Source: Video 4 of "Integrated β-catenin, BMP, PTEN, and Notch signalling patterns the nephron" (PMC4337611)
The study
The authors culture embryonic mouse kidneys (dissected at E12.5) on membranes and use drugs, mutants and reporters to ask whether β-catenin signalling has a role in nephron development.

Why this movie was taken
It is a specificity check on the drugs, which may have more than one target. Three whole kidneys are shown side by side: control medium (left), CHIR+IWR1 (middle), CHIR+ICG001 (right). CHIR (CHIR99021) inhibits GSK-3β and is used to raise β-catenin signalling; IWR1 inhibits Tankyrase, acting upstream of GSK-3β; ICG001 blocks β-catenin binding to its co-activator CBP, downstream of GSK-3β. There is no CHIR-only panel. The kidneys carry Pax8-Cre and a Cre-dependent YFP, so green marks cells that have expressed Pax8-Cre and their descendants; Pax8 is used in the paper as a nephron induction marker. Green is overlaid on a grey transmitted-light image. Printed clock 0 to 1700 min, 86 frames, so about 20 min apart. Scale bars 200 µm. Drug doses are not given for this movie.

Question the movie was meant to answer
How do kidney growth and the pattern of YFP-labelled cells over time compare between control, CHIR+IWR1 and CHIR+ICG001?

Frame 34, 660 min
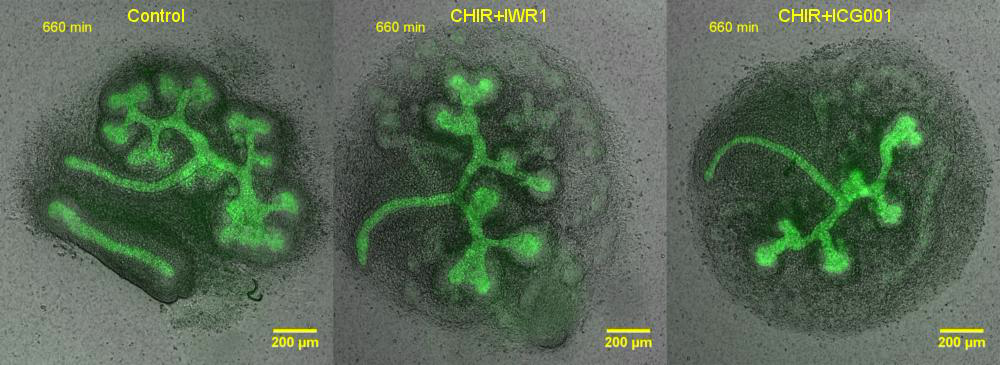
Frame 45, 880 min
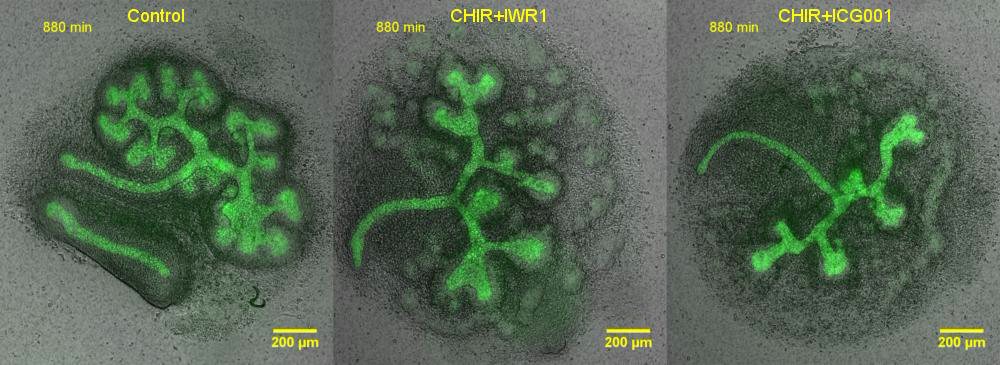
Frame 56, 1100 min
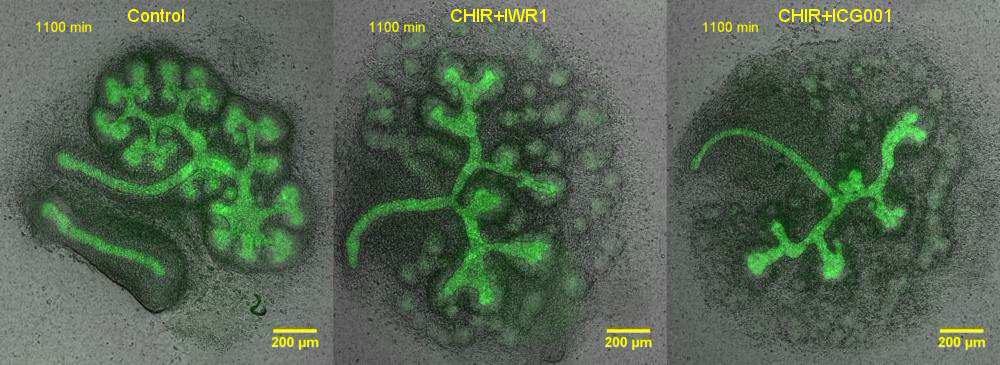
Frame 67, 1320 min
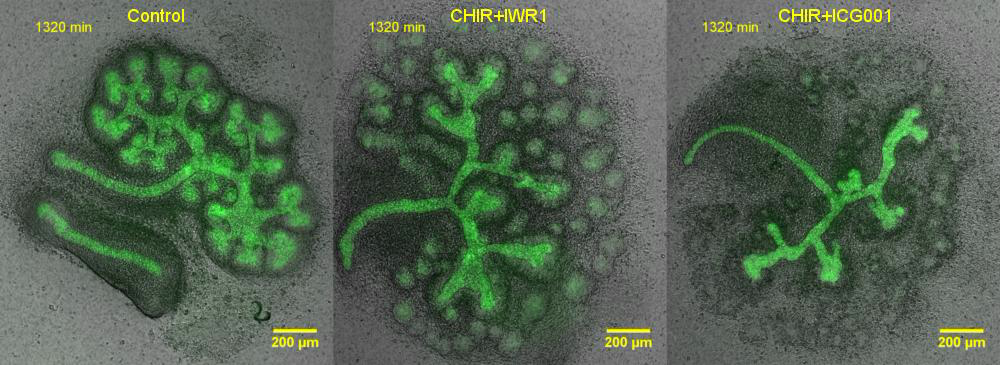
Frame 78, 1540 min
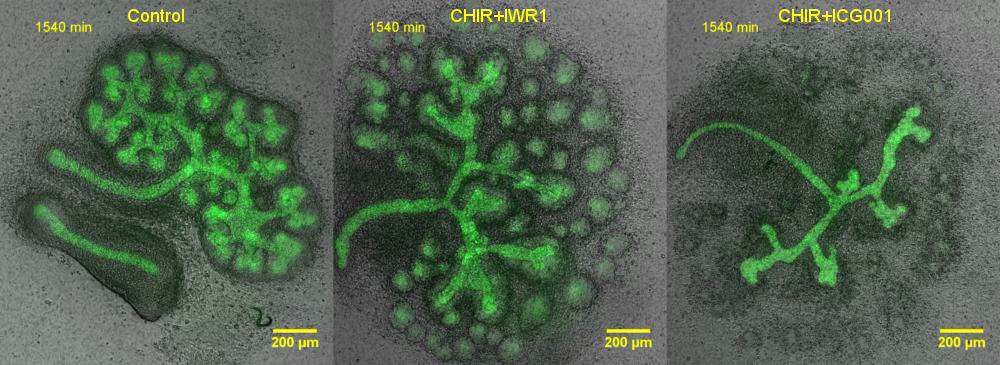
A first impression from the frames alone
A continuous ribbon of mesenchyme beads into rounded bodies, as if a sheet were breaking into droplets. Seen: the weakly labelled marginal streak in CHIR+ICG001 is a nearly continuous curved ribbon at about 580-860 min, becomes lumpy by 1000-1100 min, and is a row of separate round bodies by about 1260-1320 min. In CHIR+IWR1, lumpy bands (first faint curls by about 340-380 min) likewise resolve into separate spheres of fairly similar size. Established: CHIR-driven aggregation of cultured progenitors is reported to depend on β-catenin and cadherins. Inference: adhesion and tissue surface tension may cut a strip into aggregates of preferred size (a beading instability or local cell capture), with no local ureteric tip to position each one. Beading under ICG001 suggests this step needs less CBP-dependent β-catenin transcription than reporter accumulation does, so β-catenin's adhesive role might be separable from its transcriptional role. This mechanism is not addressed by the background.

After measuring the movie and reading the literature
Rim of kidney progenitors breaks into beads
In one cultured mouse kidney given a Wnt-activating drug plus a blocker of beta-catenin's partner CBP, a continuous strip of tissue near the edge broke up in place into a row of small round bodies, and a rim of labelled nephron progenitors did the same in another kidney given the activating drug alone.

The cause of this break-up is untested: no cell tracks, z-stacks or adhesion blockade exist in these files, and ICG001 was filmed in one kidney only.

During normal development each ureteric tip tells neighbouring progenitors to clump into one nephron. CHIR also induces progenitors at the kidney edge. How does a rim of progenitors become discrete bodies?

In the CHIR+ICG001 kidney a strip about 50-60 µm wide inside the right margin is continuous from about 420 to 860 min, lumpy by about 1000 min and a row of separate bodies by about 1260 min. Brightness variation along it roughly triples, while a parallel track changes less. Five lumps hold position as the gaps open; they are 47-65 µm across. The row looks even (mean spacing 101 µm), but that rests on four intervals, and three other detected bodies lie off the row. Faint early peaks leave a prepattern possible. The strip is mainly a transmitted-light feature with weak YFP, and the bodies later fade. In CHIR+IWR1 an upper-right band breaks, but the left bands do not.

Video 3 is the strongest support: with CHIR alone, a continuous Six2-lineage rim splits between about 260 and 740 min, leaving thin bridges. Overall the break-up is clear in 3 of 8 CHIR-treated kidneys viewed, partial in one, unresolved or not seen in four, and absent in three of three controls looked at.

I favour local condensation around fixed foci into pretubular-aggregate-like bodies. The droplet analogy is weaker: spacing of about two widths is shorter than a free liquid cylinder allows, though thickness is unknown. Movement, division and death in the gaps cannot be told apart.

That ICG001 separates adhesive from transcriptional beta-catenin is not supported. The source figure shows JAG1+ ectopic bodies persisting under CHIR+ICG001, about 2,400 µm² against about 13,000 with IWR1. That equals about 55 µm diameter, the size of the beads, so these are probably incompletely suppressed inductions. The nearest paper opened, Der 2024, shows that CHIR-driven aggregation of dissociated progenitors needs cadherins and catenins, and supports a transcriptional role.

The paper reports the ectopic nephrons, their Six2 origin and endpoint size, but in the passages and figures read not the break-up. What is left as new is modest: one tissue-level route by which a progenitor rim can divide. The next test is spacing against strip width, with Six2 and membrane labels, with and without cadherin block.

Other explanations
1. Bodies or a prepattern present early, revealed as the kidney flattens or focus changes locally, about 18%. For: single-plane view, kidney spreads, faint early peaks at later positions. Against: strip contrast rises from 18 to 32 while still unbroken, texture is steady, and Video 3 fluorescence shows a rim dividing.
2. Simple capillary (Rayleigh-Plateau) beading, about 10%. For: bodies in a row and rounding up. Against: a free liquid cylinder is unstable only to wavelengths above pi times its diameter (established theory), about 160-175 µm for 50-56 µm; row spacing is about 101 µm. The test is weak: 4 intervals, unknown thickness, blur, embedded tissue. Spacing versus width, the first reader's prediction, is untested: the one IWR1 figure (nearest neighbour 105-112 µm) is for a field of bodies, with no matching band width.
3. Local proliferation, or loss of cells in the gaps, about 12%. Needs cell tracks; not testable.
4. Separation of adhesive from transcriptional beta-catenin (first reader): not tested and weak, under 10%. ICG001 dose and residual activity are unknown, the paper's own figure has residual JAG1+ bodies, and Der et al. support a Lef/Tcf-beta-catenin transcriptional role in aggregation.

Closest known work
Nearest opened: PMC11463967 (Der 2024; passages): high CHIR makes dissociated mouse nephron progenitors aggregate, needing beta-catenin, alpha-catenin and four cadherins, with support for a Lef/Tcf-beta-catenin transcriptional role. Same cells, drug and process; differs in having dissociated cells, no continuous strip and, in the passages read, no ICG001.
PMC4337611 (source; opened): same movies, ectopic nephrons, Six2 origin and endpoint size; not the break-up.
PMC4400645 (opened, passages): PI3K inhibition gives ectopic nephron structures from Six2+ cells in explants; no strip break-up in the passages read.
Abstract only: PMC11463962 (beta-catenin dose); PMC5507405 (hair-follicle mesenchyme self-organising into periodic aggregates).
Left as new: only the tissue-level route, a continuous rim dividing in place into bodies, and its occurrence in one kidney under ICG001.

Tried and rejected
Automatic ridge trace jumped to the ureteric tip; replaced by a hand-anchored path. Video 3 shape statistics have few objects and depend on the threshold; reported, not relied on. The Video 3 scale-bar reading failed, so no sizes there. Separating YFP from transmitted light was limited by colour compression. The comparison track is not a pure null, as it crosses other structures late. A claim of regular intrinsic spacing was dropped: 4 intervals from 5 chosen bodies. Searches for tissue beading, dewetting and kidney stripe-to-spot spacing gave no kidney precedent.

